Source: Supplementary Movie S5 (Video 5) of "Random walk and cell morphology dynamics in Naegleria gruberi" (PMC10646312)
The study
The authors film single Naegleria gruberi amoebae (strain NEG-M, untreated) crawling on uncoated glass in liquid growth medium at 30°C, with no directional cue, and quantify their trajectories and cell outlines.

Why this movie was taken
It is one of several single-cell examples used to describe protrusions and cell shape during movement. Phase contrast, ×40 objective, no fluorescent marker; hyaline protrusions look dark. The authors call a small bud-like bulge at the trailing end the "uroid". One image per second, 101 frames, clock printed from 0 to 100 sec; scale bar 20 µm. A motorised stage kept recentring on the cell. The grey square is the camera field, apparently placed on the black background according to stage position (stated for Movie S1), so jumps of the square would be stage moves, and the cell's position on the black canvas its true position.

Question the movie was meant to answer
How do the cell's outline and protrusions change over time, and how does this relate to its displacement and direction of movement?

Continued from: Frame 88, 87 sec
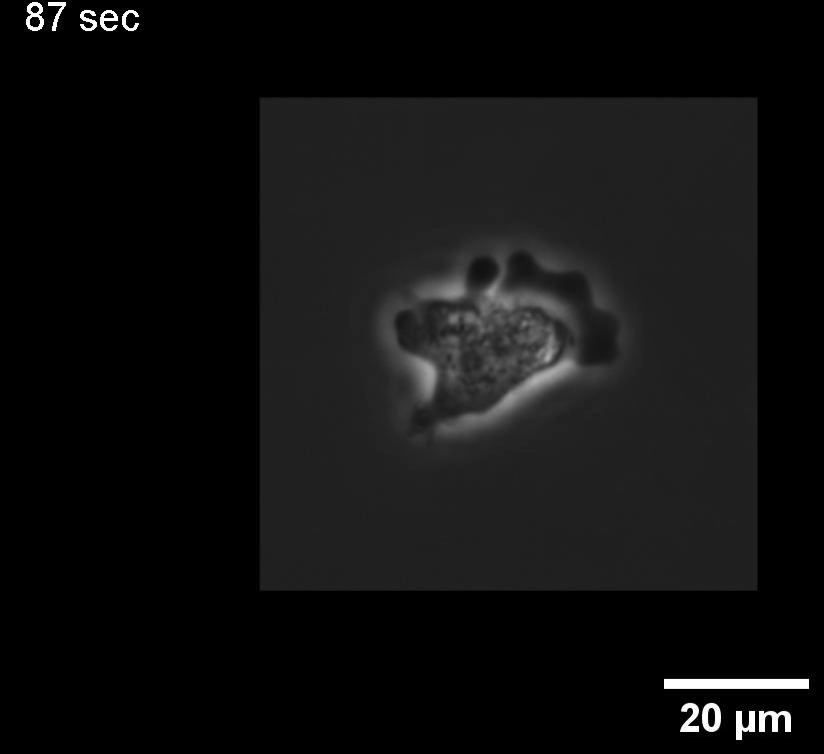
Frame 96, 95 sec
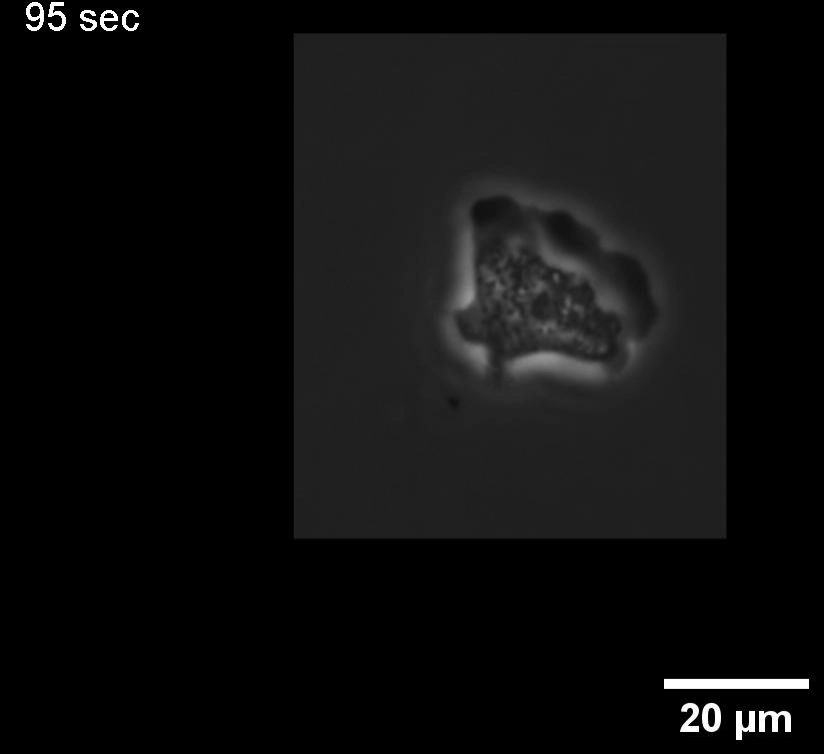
The amoeba briefly merges its leading protrusions into one broad margin and is now translocating as a whole: the probable nucleus and the granular interior move about 10–12 µm in 8 seconds. The round hyaline bud meets the crescent by about 90 seconds, closing the gap between them, and granules fill its base from about 92 seconds as its tip reaches about 8 µm beyond its former limit. This sustained broadening favours an actin-supported pseudopod, though it could have begun as a bleb. By 93–94 seconds a pale notch again sets the bud apart from the crescent, so the single margin lasts only a few seconds. The crescent advances about 5 µm, while its far end shrinks to a pale knob, so protrusion shifts toward the former bud.

The second lobe has lost: it draws in about 8 µm, mostly after 92 seconds at near 2 µm per second. The tail also moves in about 13–14 µm, leaving a speck where its tip had been, perhaps membrane torn off at an adhesion, or debris. Coordinated rear contraction probably helps push the interior forward, converting protrusion into net displacement.

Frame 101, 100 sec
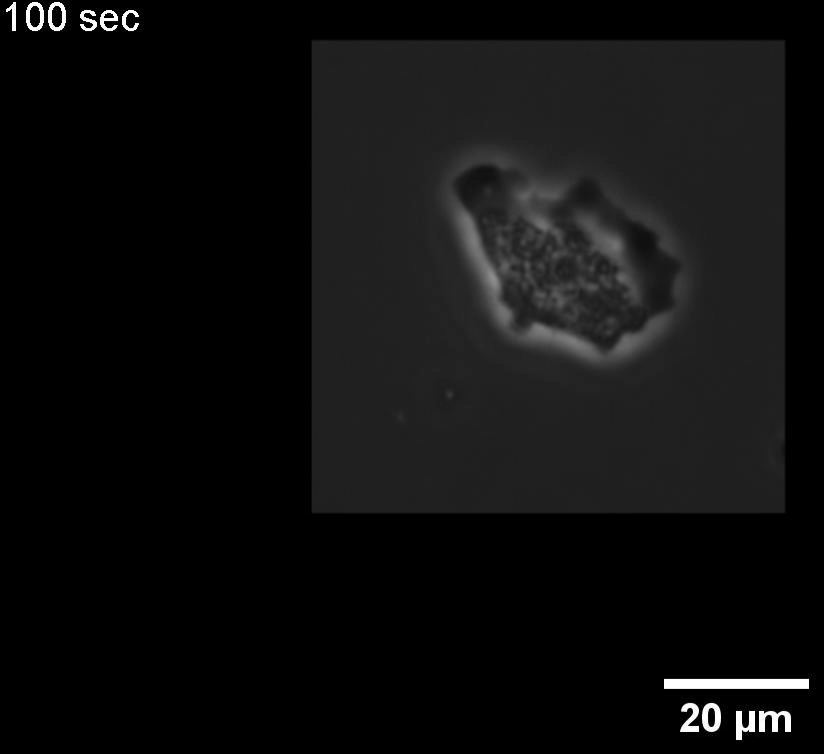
The amoeba keeps translocating as a compact body, its rear retracting into fronts that face broadly the same way. The probable nucleus moves about 7 µm in 5 seconds with the granules. The second lobe is absorbed by about 98 seconds and the tail shortens to a small knob after drawing in roughly 8 µm, leaving a straighter trailing edge, as expected if cortical contraction is now acting along the whole rear.

The leading side breaks up further. The notch beside the former bud widens, and from about 96–97 seconds a second notch splits the crescent in two. The crescent's parts are linked again by a dark hyaline band at 100 seconds, while the bud keeps angling outward. Each lobe gains about 3–5 µm, and the outermost becomes angular, suggesting that protrusion, probably actin-driven, is breaking into local patches.

The movie ends with the competition still running, but the cell travels because neighbouring lobes advance together while the rear follows.

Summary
The amoeba moves by pushing out clear protrusions, filling some with granular cytoplasm and withdrawing the losers. Actin assembly, pressure-driven blebbing and actomyosin contraction are the probable causes, but none is labelled, and in Naegleria a role for myosin 2 in migration is still untested (PMC12139777). At 0 sec it had three arms and no clear front. By 13 sec the long arm was retracting as a tail while two fronts advanced, and the body travelled steadily between them. Each broad front later narrowed into a pseudopod (15–19 and 26–29 sec), and the cell was stretched between them. By 44 sec one front had spread into an 18 µm lamella, but travel had almost stopped. The lamella collapsed after 48 sec, and by 70 sec it had become the tail while the rival end led. Lobes then competed along the new front, merged into a broad margin around 90–92 sec, and partly split again from 93 sec as the compact body travelled. The body moved roughly 38 µm before the turnaround and 38 µm after it, about 43 µm net.

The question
Partly answered. Outline and path are linked: the body moved about 1 µm per second in the first 29 sec, only about 0.15–0.2 when the cell was longest and pulled between opposed ends (44–60 sec), and about 1 again once it was compact with neighbouring fronts (78–100 sec). Elongation with opposed ends, rather than branching or the number of fronts, went with slow travel: with two diverging fronts the body still advanced between them, on a nearly constant heading, until about 29 sec. Direction changed sharply, by roughly 110°, when a front became the tail. Protrusion alone predicted direction poorly: the broad lamella at 44 sec failed, as did the second lobe at 78 sec. One cell cannot establish the general relationship.

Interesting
1. The reversal had an order. The old lamella began to collapse after 48 sec and retracted slowly from about 59 sec; a new front formed at the opposite end by 63–64 sec; only after 66 sec did the old front retract fast, near 2 µm per second, as the new one stopped extending. Membrane tension, pressure or adhesion release could couple the ends. The order is clear, the cause uncertain. Myosin inhibition, a tension probe and adhesion imaging could separate these.

2. Broad lamellae repeatedly gave way to narrow pseudopods, from a corner at 15 sec and mid-margin at 26 and 54 sec. Several of these lobes were smooth and rounded, and the one at 26–31 sec then widened into a scalloped lamella. In this species rounded edges on glass lack actin polymer and wrinkled ones contain it (PMC13598255), so the cell may switch between blebs and lamellae. I am fairly confident of the pattern, less so of the mechanism. Fixing and staining actin in a filmed cell, and Arp2/3 inhibition, could test it.

3. Fine strands trailed from the tail at 70–78 sec, and specks remained near its path at 100 sec, one of them where the tail tip had been at about 91 sec. The cell may shed adherent membrane, but debris is possible, so confidence is low. Membrane dye with interference reflection or electron microscopy of the tracks would test this.

